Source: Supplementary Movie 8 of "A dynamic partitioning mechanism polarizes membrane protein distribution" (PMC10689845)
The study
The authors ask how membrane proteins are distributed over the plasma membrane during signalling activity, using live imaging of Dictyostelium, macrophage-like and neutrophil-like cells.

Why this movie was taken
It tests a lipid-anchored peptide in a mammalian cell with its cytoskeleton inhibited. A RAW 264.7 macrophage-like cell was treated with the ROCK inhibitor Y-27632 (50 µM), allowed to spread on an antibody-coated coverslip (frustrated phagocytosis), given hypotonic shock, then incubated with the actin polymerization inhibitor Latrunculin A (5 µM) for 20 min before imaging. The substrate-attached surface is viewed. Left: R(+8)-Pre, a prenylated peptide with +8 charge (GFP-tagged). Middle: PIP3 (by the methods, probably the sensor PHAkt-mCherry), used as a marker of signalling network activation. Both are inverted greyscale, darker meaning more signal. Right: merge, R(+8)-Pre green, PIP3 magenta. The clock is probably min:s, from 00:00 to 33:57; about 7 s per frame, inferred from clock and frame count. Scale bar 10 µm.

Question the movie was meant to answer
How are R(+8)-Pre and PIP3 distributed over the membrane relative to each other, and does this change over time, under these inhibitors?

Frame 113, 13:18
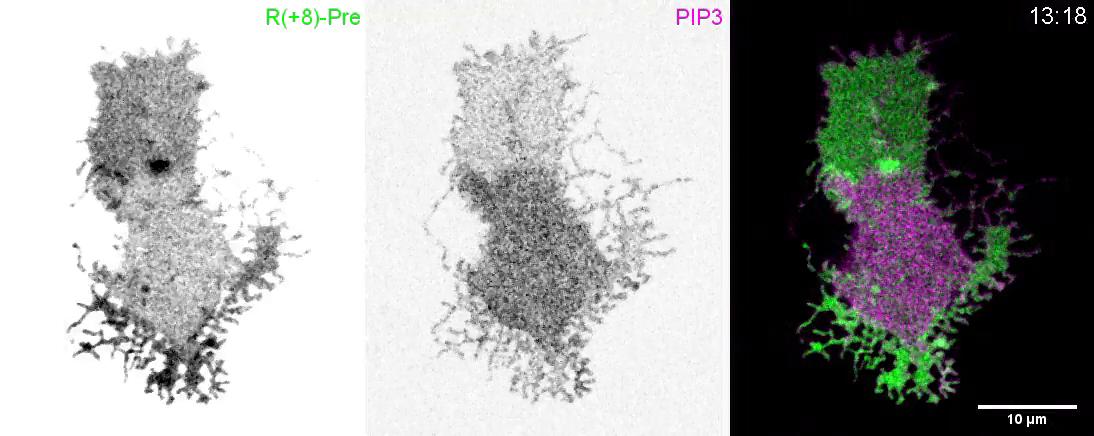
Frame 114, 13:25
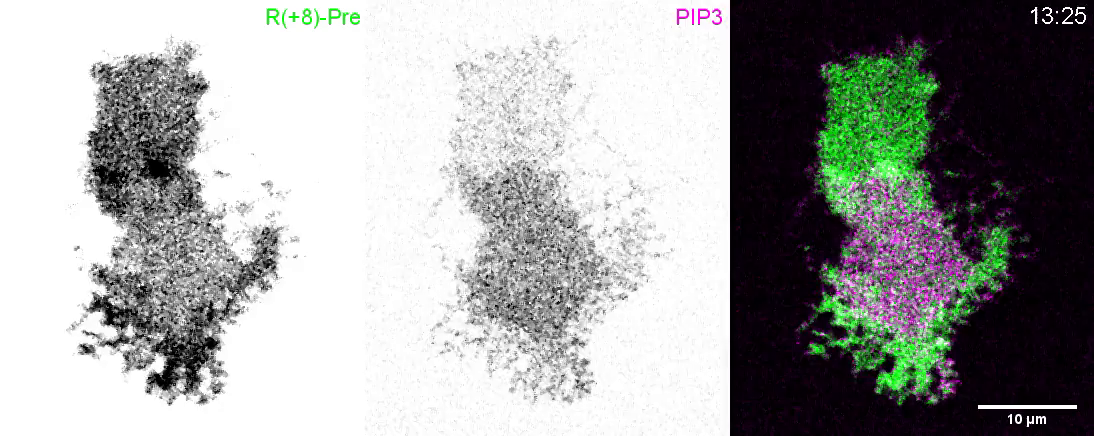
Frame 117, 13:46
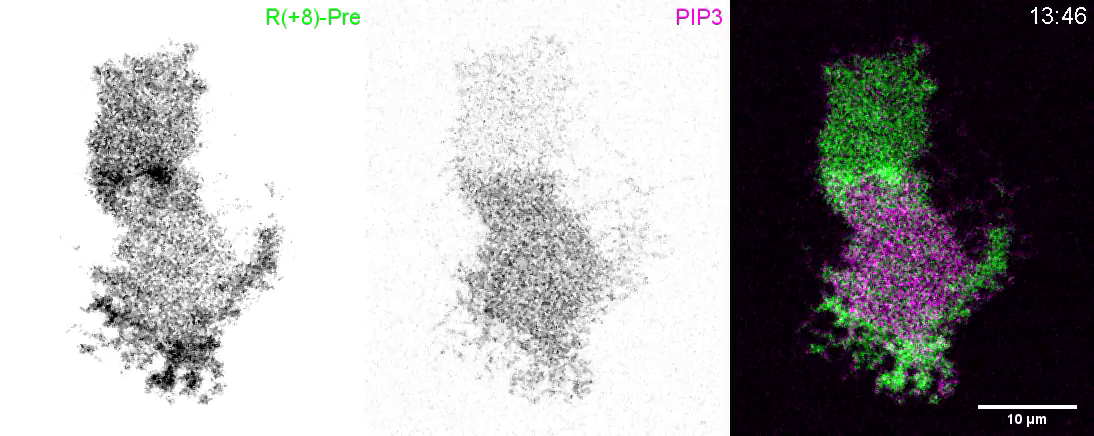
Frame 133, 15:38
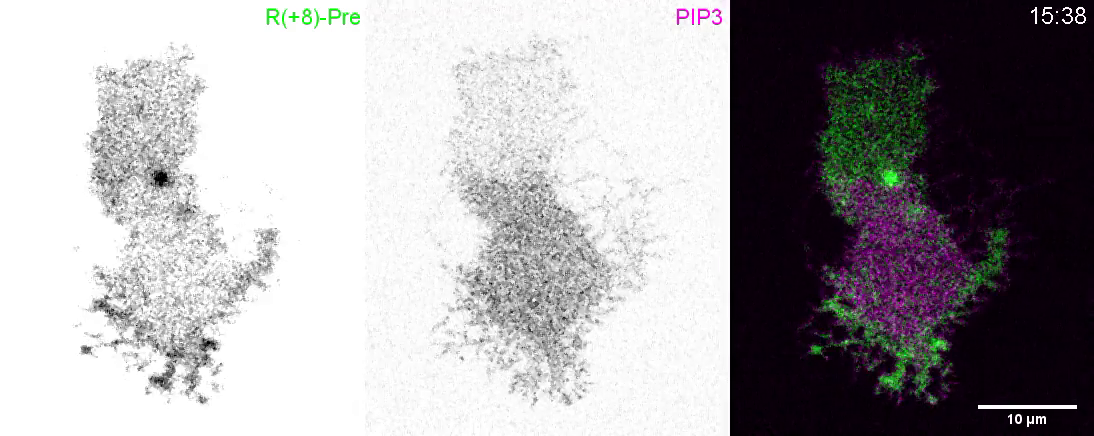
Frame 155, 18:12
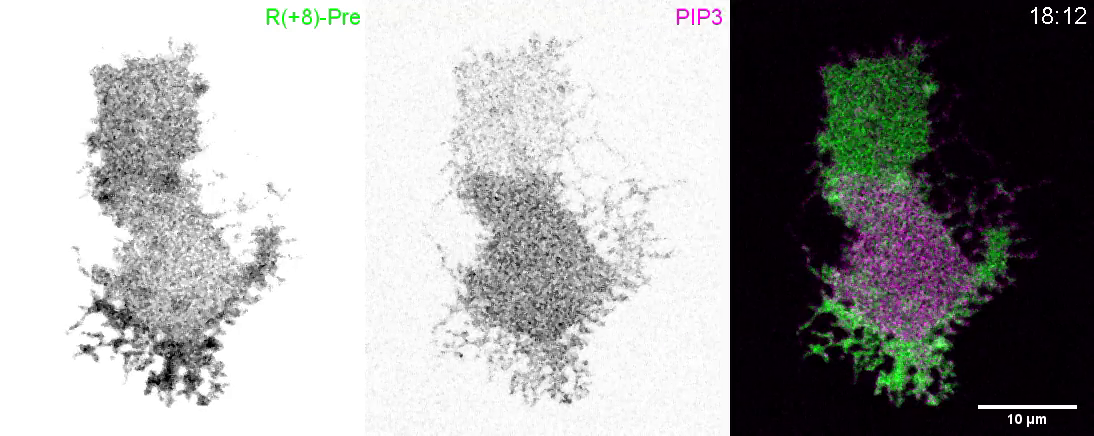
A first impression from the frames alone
The notch at the PIP3 border seems to deepen after the front arrives, so the border may shape the neck instead of the reverse. Seen: at 12:29-13:18 the main constriction lies a few micrometres behind the front, below the left flank bulge, and the lobe edge at the front itself is nearly straight. By about 19:29 clefts lie on both flanks at the border, and by 29:03-33:57 the lobe tapers into them. This complicates the summary's idea that a pre-existing narrowing pinned the front. Inference: a PIP3 or charge discontinuity could locally change adhesion or tension and favour edge retraction there, without ROCK or new actin; passive edge retraction coinciding with the border is the simpler alternative.

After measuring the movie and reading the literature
Two edge clefts opened beside the PIP3 border
In one drugged macrophage-like cell, a moving signalling border slowed and stopped, and the attached edge peeled back abruptly on each side just beside it, once as the border was stopping and once about two minutes later; whether the border caused this cannot be told from one cell.

What cannot be settled comes first: this is one cell with two clefts, adhesion was not imaged, and no second cell of this condition exists in the paper. Order and position can be measured; cause cannot.

In this spread macrophage-like cell, treated with a ROCK inhibitor and then latrunculin, the PIP3-rich region withdrew from an upper lobe, slowed and stopped. The first reader proposed that the neck at the resting border formed after the border arrived. I measured the attached outline and front in drift-corrected frames.

Late formation of the neck is real, but its history differs from the description. The PIP3 edge moved at about 1.65 µm/min at first, later about 0.37 µm/min, and stopped at about frame 121. The right flank emptied between frames 113 and 115 and the left between frames 135 and 138, each as a step that survives added blur. The waist went from about 10.3 to 7.4 µm by frame 166, then stayed at 7.4-7.9 µm. It did not deepen through 29:03-33:57. On both flanks the local border had passed the cleft height minutes earlier.

The finished neck therefore did not stop the front: the front had stalled before the left cleft opened, and an older narrow zone further on was never reached. The right cleft opened during the last advance, where the outline already stepped inward, so some help from shape is possible.

A scan of the lobe, flanks and upper body tested whether peeling favours the border. While the border was stalling or stalled (frames 113-180), 3 of 3 lost patches lay within 1.5 µm of it. Before that only 3 of 10 did, and after it 0 of 1: 6 of 14 in all. Some losses were deep in PIP3-rich membrane. A chance estimate of 0.025 for two near-border clefts is post hoc. Passive peeling of a shrinking, actin-free edge explains the whole record most simply; a local effect of the border on attachment remains open at about 15-18%. Focus changed at frames 112-114, which weakens the exact timing on the right; the left step has no such problem.

Movie 7, without inhibitors, shows a PIP3 border settling near a waist that was already present, the opposite order; with actin active it is no proper control.

The paper describes only complementarity of peptide and PIP3; Supplementary Fig. 7c shows this cell but no frame from the interval when the clefts opened. Published work treats the reverse direction, curvature or narrowing pinning fronts (PMC8479871; PMC5746273). Interference reflection imaging of more cells, or patterned antibody with and without necks, would decide it.

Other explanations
1) The border promotes local detachment (first reader's idea): about 18%. FOR: local passage precedes both clefts (2 of 2); 3 of 3 patches in f113-180 are near the border. AGAINST: only 3 of 10 earlier patches and 0 of 1 later patch are; the lag differs by flank (5 and 10 min); one of the 3 lies on the PIP3-rich side; no deepening while the border stays; no adhesion or tension readout. 2) A pre-existing neck pinned the front and the later clefts are incidental or reinforce the stall: about 12%. FOR: theory predicts pinning at narrowings (PMC5746273); a right-hand step was there from the start; the right cleft and the last 1.2 µm of front advance occur together (f113-121). AGAINST: at f73-113 the waist height was at most about 0.5 µm narrower than just below it; the old narrow zone (y about 200-235, about 10.3 µm) lies 2-5 µm beyond where the front stopped; the left cleft opened about 105 s after the stall. 3) Focus or display artefact: about 5%. FOR: the right step falls on a focus and gain change at f112-114. AGAINST: the left side stays at about 1.0 across it, both channels empty on the right, the cleft persists in later sharp frames, added blur does not refill it, and the left step has no focus change.

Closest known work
Nearest: PMC8479871 (opened): PIP3 waves in latrunculin-treated Dictyostelium are guided and pinned by curvature at the contact perimeter; same actin-free condition, but shape acts on wave, and no reshaping of the perimeter is reported in the passages read. PMC5746273 (opened): theory that bistable fronts pin at narrowings of a fixed domain; no peeling. PMC11079865 (opened): model of curvature-limited PIP3 waves on fixed shapes. PMC10689845 (source, opened): same cell, complementarity only. PMC6203803 (abstract only): PTEN/PIP3 mutual inhibition gives bistability. Left as new: abrupt edge clefts beside a stalling PIP3 border with actin and ROCK inhibited, in one cell. Searches in checks returned no report of it.

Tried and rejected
Single-threshold silhouettes of the summed channels failed in dim frames 60-112 (lobe lost); replaced by row-normalised masks. Mask widths from the PIP3 channel were rejected, since fibres and the PIP3 step corrupt the edge. Gradual deepening: rejected, the cleft boxes show steps and then a plateau. Pure focus artefact: rejected for the left cleft, unlikely for the right after the added-blur control. 'Clefts form only at the border': rejected, 8 of 14 lost patches lie elsewhere. 'All on the PIP3-poor side': rejected for 1 of the 3 patches after f113. Some patches before f113 rest on out-of-focus frames, so their step times are unsafe; the f49-56 to f113 comparison itself is between frames of good focus. Movie 7 outline and PIP3 ratio: the rear border retreats from the tail and settles near a waist of about 117 px that had been about 114-130 px since f61, so there the narrowing came first, with actin active.

